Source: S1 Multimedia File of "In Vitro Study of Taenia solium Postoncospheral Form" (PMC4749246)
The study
The authors hatch and activate oncospheres (the larvae released from eggs) of the pork tapeworm Taenia solium and culture them with mammalian feeder cells, aiming to obtain the postoncospheral (PO) form, the stage between oncosphere and cysticercus. They examine its morphology and antigenic proteins at 15, 30 and 60 days of culture.

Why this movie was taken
It is part of the basic description of the living PO form at 15 days, the youngest of the three ages studied. Parasites for the morphology work were grown on confluent monolayers of HCT-8 human intestinal cells at 37°C and inspected with an inverted light microscope; the caption does not name the feeder line or the microscope used for this file. Single panel, transmitted light, no fluorescent marker described. The granular material around the parasite is not labelled. The objective, scale, frame interval and real duration are not given, and no clock or scale bar is visible in the two frames checked.

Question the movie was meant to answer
What does a living 15 day PO form look like, and does its shape or position change over time, and if so how?

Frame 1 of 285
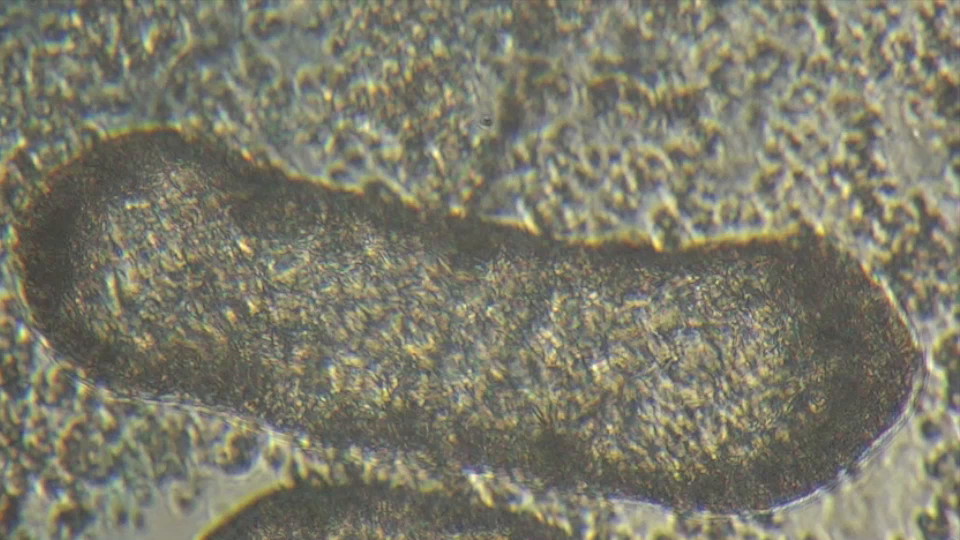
The animal is a young *Taenia solium* larva remodelling from a six-hooked oncosphere toward a bladder-like cysticercus. In other taeniids, this stage is wrapped in a living syncytial tegument whose microtriches, fine surface projections, enlarge the area for taking up nutrients. Beneath it lie muscle fibres, the tegument's nucleated cell bodies and proliferating germinative cells, and a fluid cavity later opens inside. With no gut, the larva must feed through its surface, here from medium conditioned by feeder cells, which are probably the granular material around it, though some may be debris.

At 15 days this larva is an elongated sac, slightly narrowed between two rounded ends. Its dense margin and more translucent, finely textured centre fit a cellular wall around a looser or fluid-filled interior, but a thick, curved body would also look darker at its edge. A thin, clear fringe along part of the border is probably the outer tegument, possibly its microtriches. No hooks or scolex can be made out, and a second, similarly dense body, probably another larva, lies alongside.

The elongated, waisted form could be a muscle-driven pose or a resting shape; one frame cannot separate them. The movie tests whether the body wall contracts, and whether that merely reshapes the larva or also moves it.

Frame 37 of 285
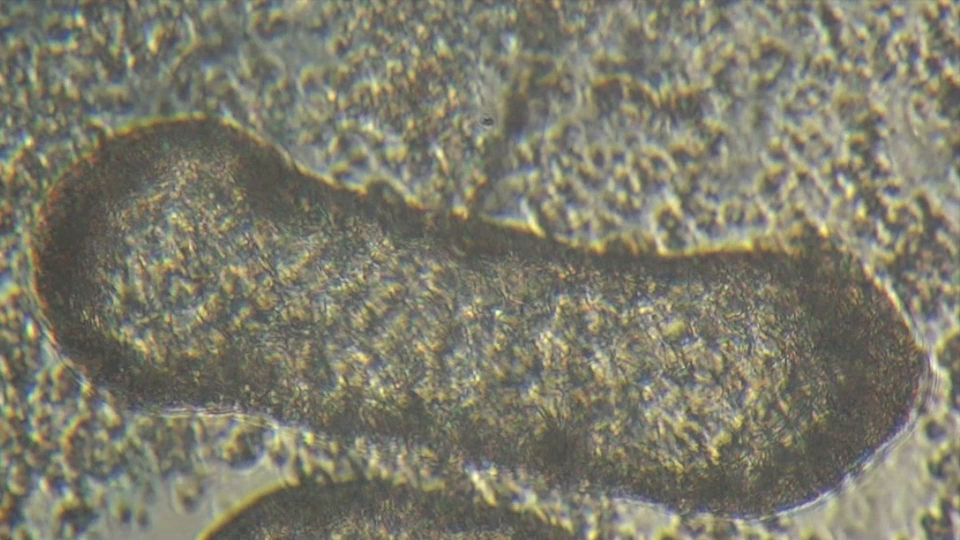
The larva is alive and contracting: its blunt, rounded end, whose tip lies slightly nearer the neighbouring larva, is slowly drawing in. That tip retreats by about two per cent of body length, while the lobe behind it widens by about one per cent and both its shoulders fill out, so the step down into the waist is sharper. The opposite, more tapered end keeps its length but swings sideways toward the neighbour by up to about one per cent, and its other flank sinks. The field itself drifts a little, but these movements remain when read against the feeder layer, and the neighbour holds its place.

Shortening with widening is what a soft body of nearly constant volume should do when lengthwise muscle shortens. In another tapeworm, circular and lengthwise fibres appear beneath the tegument early in larval remodelling (PMC10614006), so such fibres are probably acting at the blunt end, though release of an earlier stretch could look similar. The retreat is smooth, with no twitch. The coarse texture inside this lobe moves toward the waist with the wall, so tissue as well as outline is being displaced.

This supports a muscle-driven pose over a fixed shape, but it is reshaping rather than crawling so far.

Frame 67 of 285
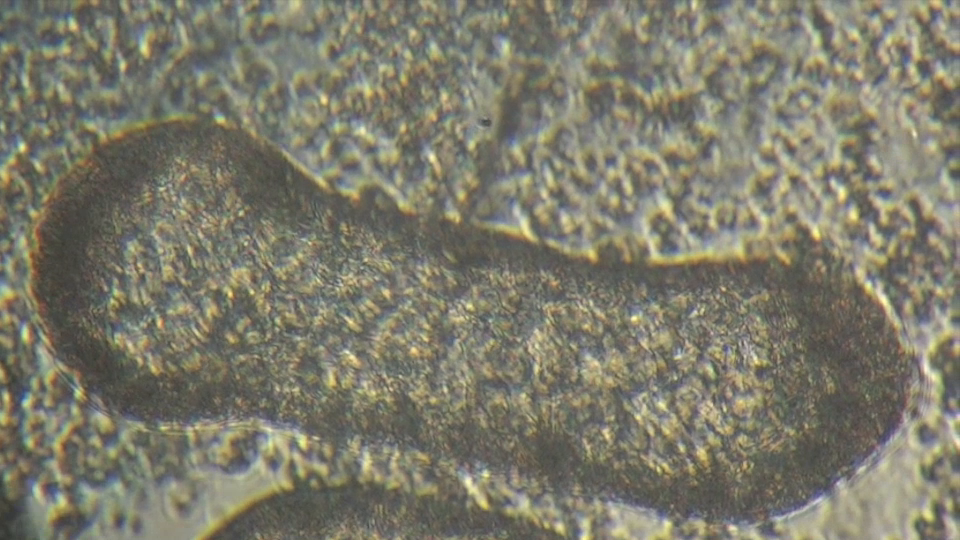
The larva keeps shortening slowly, mainly at the lobe nearer the neighbour. That tip draws in by a further 0.7 per cent of body length, more slowly than before, and the lobe widens by one to two per cent as both its flanks bulge, the one facing the neighbour most. The notch where the waist begins therefore deepens. The waist's neighbour-facing flank sinks inward slightly.

The far end now joins in weakly: the side of its tip facing away from the neighbour draws in by about half a per cent and the adjoining flank goes on sinking, while its most advanced point hardly moves. The lobe swings a little more toward the neighbour, so this is partly a gentle bend and not simple lengthwise withdrawal.

Swelling of one lobe while waist and far flank sink fits a hydrostatic skeleton, in which body-wall muscle raises internal pressure and soft contents push into the less tense part. Lengthwise fibres probably drive the shortening and circular fibres may hold the waist; a slight roll could also produce part of the change. The slow pace fits sustained, tonic contraction, though the real time scale is unknown.

The feeder layer and neighbour stay fixed relative to each other and neither end advances, so this is still reshaping, not crawling.

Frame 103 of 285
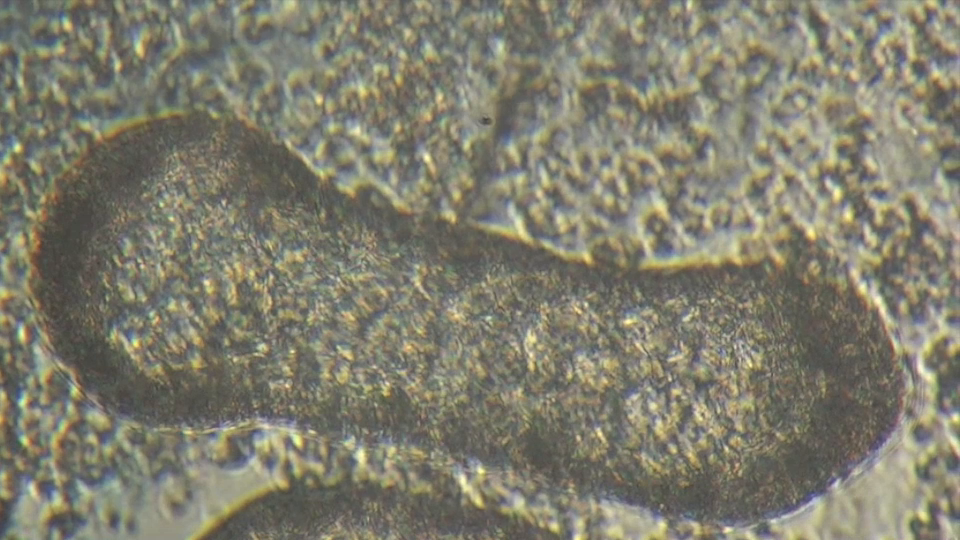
The larva's slow contraction continues at the lobe nearer the neighbour, and its swelling is now greatest on the flank facing away from that neighbour. The tip draws in by about another half per cent of body length, again without a twitch or rebound. The shoulder facing away bulges outward by roughly one per cent and grows rounder, while the neighbour-facing flank fills only slightly and the waist continues to narrow.

Contents displaced by the shortening are probably being pushed toward this shoulder: the coarse texture in the lobe slides toward the waist and the shoulder together with the wall. Which side yields may be set by local muscle tone, but a slight roll or bend could also favour one flank.

The far end changes little in length, by at most half a per cent, but still leans toward the neighbour, opening a thin clear gap between the tegument of its other face and the feeder cells, which are not visibly dragged along. The larva therefore seems only loosely attached there, if at all. Fine lines in this gap run parallel to the tegument; they could be surface projections, but optical fringes are as likely. One end is withdrawing without the other advancing, so this remains reshaping rather than crawling.

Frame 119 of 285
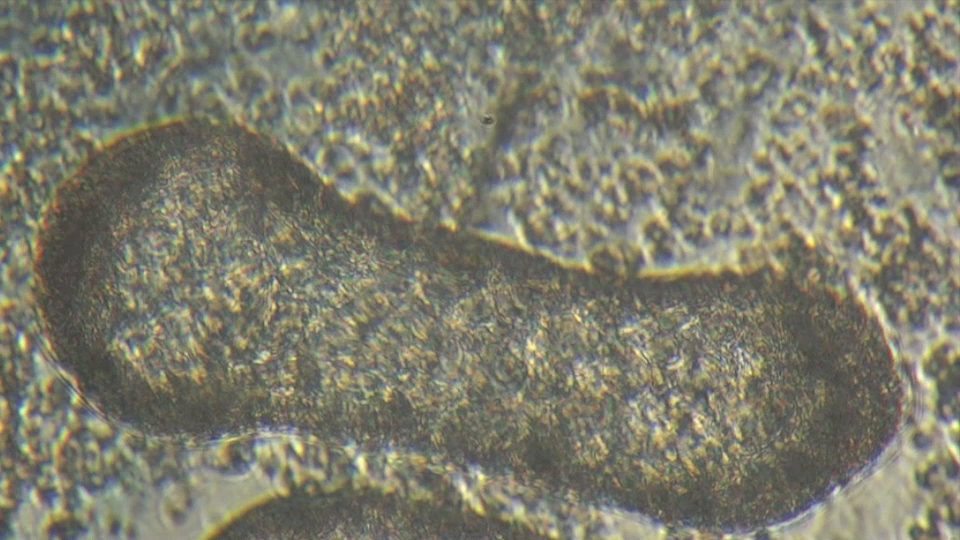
The larva continues the same slow contraction at the lobe nearer the neighbour, with no reversal. That tip draws in by about 0.3 per cent of body length, and the shoulder facing away from the neighbour goes on bulging outward near the waist; the neighbour-facing flank also fills slightly. The far end has stalled, with no measurable change in length. The whole field, feeder layer and neighbour included, slides together here, so the apparent sinking of the larva toward the neighbour is stage or camera drift and not muscle.

A shoulder that keeps filling as the tip behind it shortens fits steady displacement of soft contents from tip toward waist. The waist facing the neighbour sinks a little further, so circular fibres there may be resisting the pressure, though a passive fold at the junction between the two lobes would look much the same.

The change is small and smooth, as expected from sustained contraction. Neither tip advances, so there is still no crawling.

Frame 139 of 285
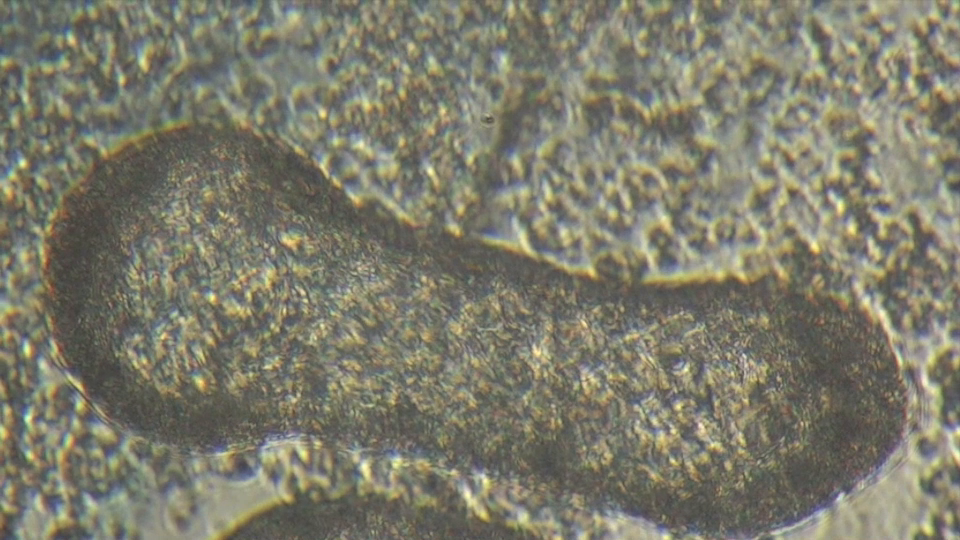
The larva goes on contracting locally at the lobe nearer the neighbour and does not move as a whole. Relative to the feeder layer, that tip draws in by about 0.4 per cent of body length, while both flanks of the lobe swell near the waist, the one facing away from the neighbour most clearly. The far tip stays where it was. The neighbour also keeps its place among the feeder cells; the drift of the whole field is shared by everything and does not indicate a current or a push between the larvae.

Lengthwise muscle near the tip is probably still squeezing soft contents toward the waist, where they push the shoulders out. The coarse texture inside the lobe moves the same way, which supports real displacement of tissue over a mere change of outline, though a slight roll could add to it.

The waist's neighbour-facing flank continues to sink, so the lobe is becoming more clearly set off from the rest of the body. With one end slowly shortening and the other still, there is no sign of crawling.

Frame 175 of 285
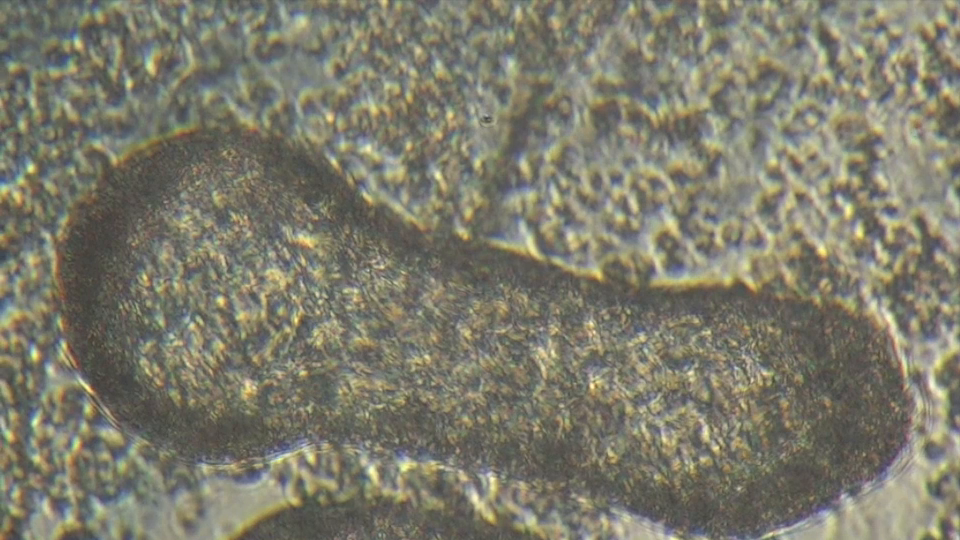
The larva's lobe nearer the neighbour is now swelling mainly on the side facing that neighbour, while its tip still draws in slowly. The tip retreats by about half a per cent of body length, and the neighbour-facing flank bulges by one to two per cent close to the waist, deepening the notch there. The opposite shoulder also fills a little. The far tip does not advance; late in the interval its face begins to draw in by less than one per cent.

A lobe that shortens while widening is what lengthwise muscle acting on nearly constant-volume contents should produce. The coarse texture where lobe meets waist also regroups into oblique strands, probably compressed contents or folds rather than identifiable muscle bundles. The waist's neighbour-facing flank sinks inward at the same time, so the narrowing is local, though a slight roll could contribute.

The bulging flank advances over the small rounded cells lying between the two larvae, covering them progressively without pushing them far, so the tegument probably slides above or past them. The neighbour itself holds still relative to the feeder layer, which argues against a current or contact as the cause. This is still reshaping, not crawling.

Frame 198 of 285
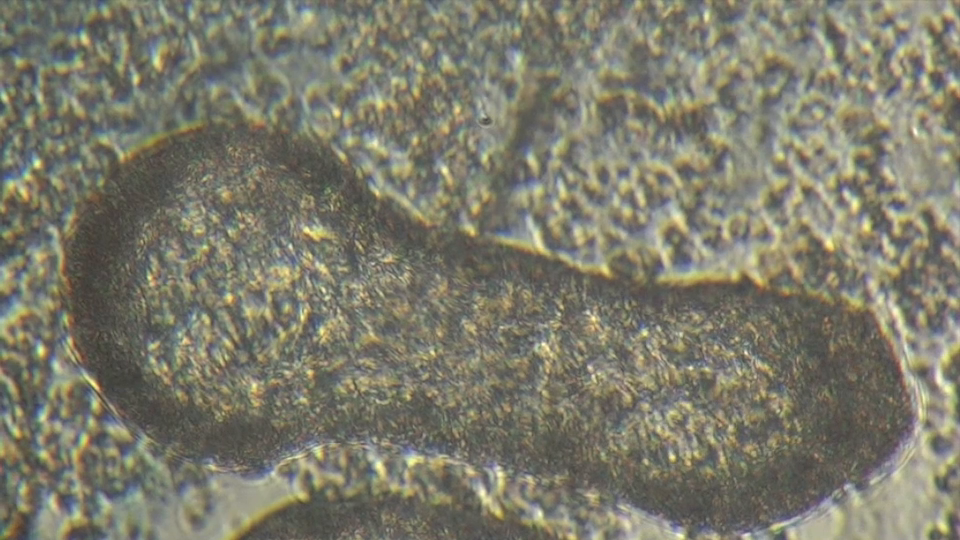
The larva is switching ends: the lobe nearer the neighbour has stopped shortening, and the far end has begun to contract. The near tip holds its position, while its neighbour-facing flank still swells by about half to one per cent of body length just before the waist, keeping the notch there sharp. The far tip draws in by a little under one per cent, at a quickening pace, and its outer shoulder becomes more angular rather than evenly rounded.

The inner texture of the far lobe starts to move toward the waist with its wall, which fits lengthwise muscle becoming active there and pressing contents toward the near lobe. Uneven wall tension, or a spot where the tegument holds to a neighbouring cell, could give the angular shoulder, but a slight roll could do the same.

The neighbour and the feeder cells beside the far end hardly move relative to each other, so a current is unlikely and the larva's own contraction is favoured. The tegument slips past the feeder cells without visibly dragging them, and no tip advances, so nothing yet indicates crawling.

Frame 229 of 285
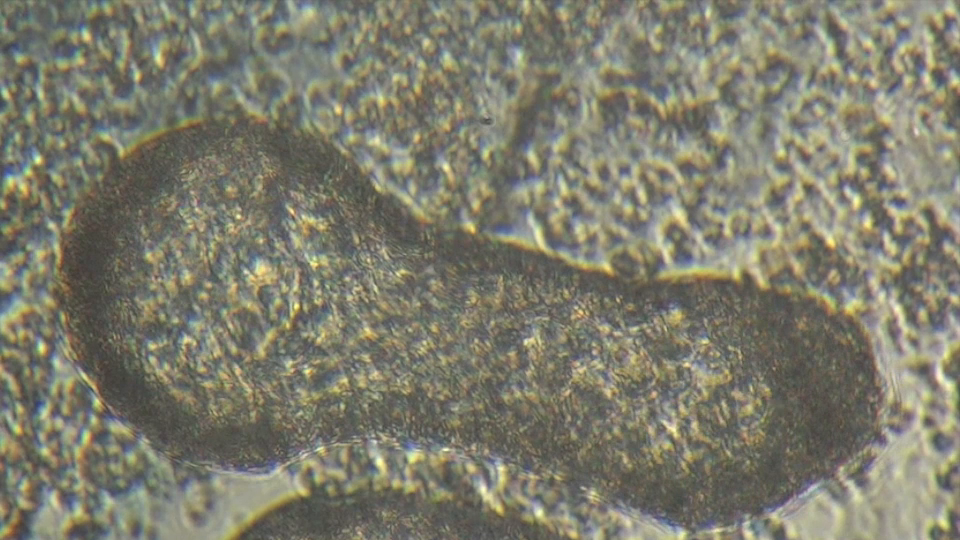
The larva now contracts strongly at the end farther from its neighbour, the fastest movement so far. That end continues the withdrawal it had just begun, quickens, and draws in by three to four per cent of body length, soon holding a nearly steady pace of about 0.1 per cent per frame. Its angular corner stays near a feeder cell as the rest of the face recedes, then rounds off, which could reflect a brief local hold by the tegument or only a passing state of the wall.

Lengthwise muscle is probably active here. The coarse texture of the whole far half streams toward the waist with the wall, and the near lobe responds: its tip pushes outward by about half a per cent and its flank facing the neighbour fills slightly. The far lobe also bulges a little on its neighbour-facing side just behind the tip. These gains are smaller than the outline lost at the far end, so much of the displaced volume must thicken the body out of view. A slight roll could add to this.

The neighbour and feeder cells hardly move, so a current is unlikely to explain the shortening. The withdrawing edge uncovers rounded cells it had been lying over, and the fine lines beside it travel with the tegument. The two ends have contracted in turn, with little advance, which suggests slow, locally controlled muscle activity and not progression.

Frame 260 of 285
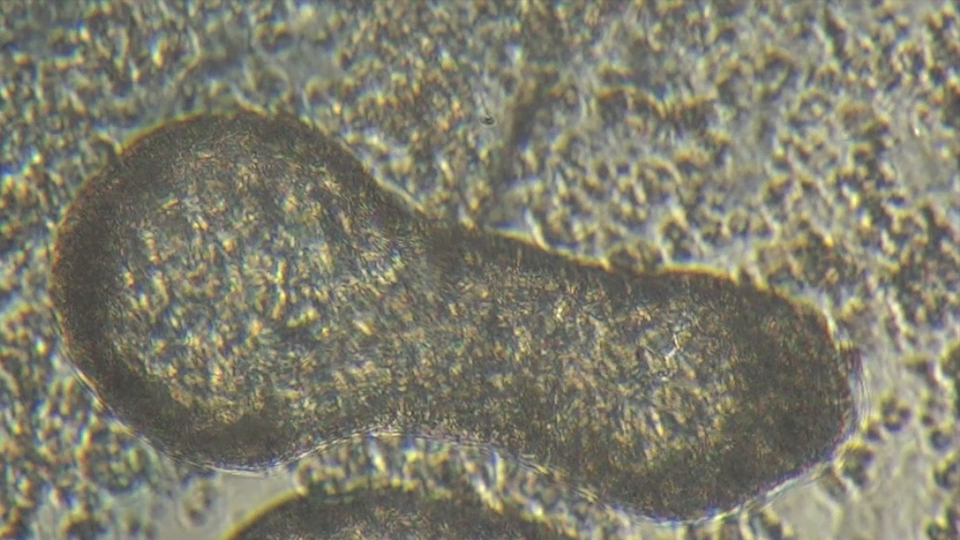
The larva goes on withdrawing the end farther from its neighbour, and part of what that end loses moves toward the opposite lobe. The far tip retreats by about three per cent of body length without visibly widening. The near lobe gains much less: its tip pushes outward by only about 0.3 per cent, and its flank facing away from the neighbour swells slightly. The waist does not tighten further but bows away from the neighbour, its outer flank filling as its neighbour-facing flank sinks.

Lengthwise muscle is probably shortening the far end and driving soft contents through the waist, since the coarse texture of far lobe, waist and near lobe all moves the same way. But the outline regained by the near half is only a small fraction of that lost by the far half, so most of the displaced volume is probably taken up as thickness, which also fits the denser look of the shortened end. A slight roll or focus change could contribute.

The feeder cells and neighbour barely move, so a current is unlikely. Cells the larva had been lying over come into view beside the retreating edge and stay where they are, so attachment is weak. Fine lines outside the tip keep pace with it, which suits a surface layer or optical fringes better than threads fixed to the cells.

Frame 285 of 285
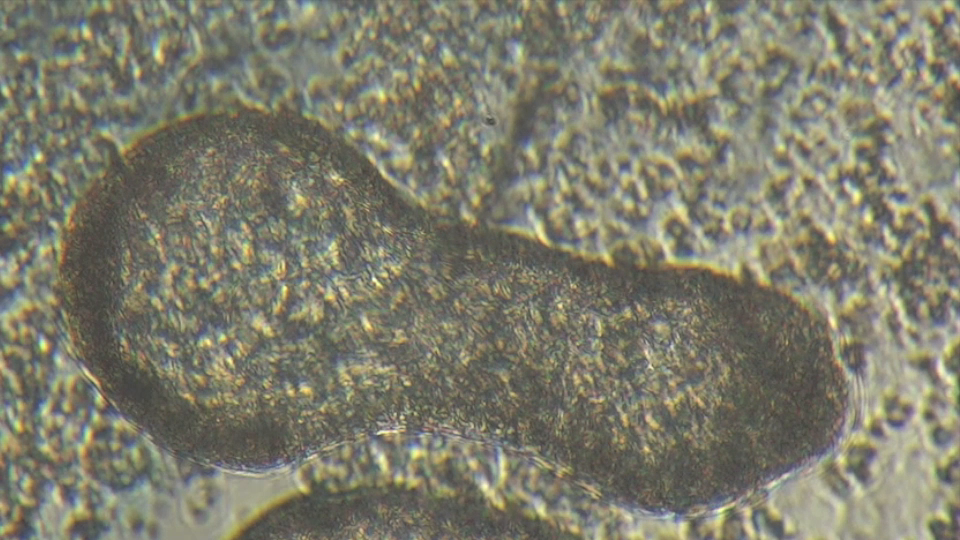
The larva remains shortened, but the active site switches from the end farther from its neighbour to the opposite lobe. The far tip withdraws only about one per cent more of body length and slows nearly to a stop. The other lobe's tip then reverses its recent extension, drawing in by about half a per cent, fastest at the end.

As that tip retreats, the lobe's flank facing away from the neighbour fills out toward the waist, keeping the notch sharp. Lengthwise muscle near the tip is probably pushing contents that way, since the inner texture now moves from the tip toward the waist. A slight roll could look similar, and a focus shift may explain some texture change. The feeder cells stay nearly fixed.

Over the whole movie, the larva ends shorter, with both ends drawn inward: the near lobe contracted first, the far end later and more strongly, and only the near tip partly reversed. This is living body-wall motility that chiefly changes shape; it does not show crawling, and without a time scale its rate is unknown.

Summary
The postoncospheral larva is a gutless, tegument-covered sac that probably works as a hydrostatic skeleton: body-wall muscle squeezes soft contents, so shortening in one region swells another. No clock is given, so times are frame numbers. The field drifts by up to about 25 pixels, so movements are read against the feeder layer; neither the whole larva nor its neighbour shifts bodily.

From frame 1 to about 175 the lobe nearer the neighbour contracts: its tip draws in by about 4% of body length, fastest at first, while both shoulders bulge and the waist narrows. The far end hardly shortens then, only leaning toward the neighbour until about 103. From about 180 the far end takes over and withdraws by about 10%, most of it between 198 and 260, as its inner texture streams toward the waist. The near tip extends slightly, then draws in again by 285.

Overall, the larva shortens by roughly 14%, its near lobe widens by about a third, and the waist narrows by about a tenth, all of that before 200. An elongated sac thus becomes an asymmetric dumbbell, without twitches.

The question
The movie answers this partly. A living 15 day form appears as a dense-walled sac with a paler, coarse-textured interior, a thin clear surface fringe, and no visible hooks or scolex; 15 day forms are also reported as oval, hookless and motile in later work (PMC6435196). Its shape clearly changes: frame 1 shows a long, weakly waisted body, 103 and 139 a swelling near lobe and developing waist, and 229 and 285 a shorter body with one enlarged lobe. Both ends finish further inward. The midpoint between the tips shifts about 3% of body length toward the near end, because the far end shortened more and not because the body travelled, so crawling is not shown. Muscle is inferred, and rolling may contribute. Real speed, size and how typical this individual is remain unanswered.

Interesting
First, the two ends contract in turn, and the far end's large shortening is not matched in outline by the near lobe: the projected area falls by roughly a tenth. Some tissue does move through the waist, but much of the volume probably goes into thickness. I am moderately confident of partial transfer, less of its mechanism. Phalloidin staining of muscle, tracking of internal granules, volumetric imaging and reversible muscle relaxants would test it.

Second, the far end slides back from the feeder cells without visibly dragging them, uncovering rounded cells it had been lying over, while the near lobe's swelling flank covers others. Weak attachment is likely, though one corner seems to linger at a cell around 213 to 221. The fine lines at the edge travel with the tegument, so they are more likely a surface layer or optical fringes than threads fixed to the cells. Electron microscopy and focus series could distinguish these.

Third, cell-poor patches lie beside the larvae from the first frame. Repeated movement, secreted products or nutrient depletion might thin the feeder layer, but patchy seeding is equally possible, so confidence is low. Long-term imaging with live/dead staining, comparing live larvae, killed larvae and larva-conditioned medium, would separate these.

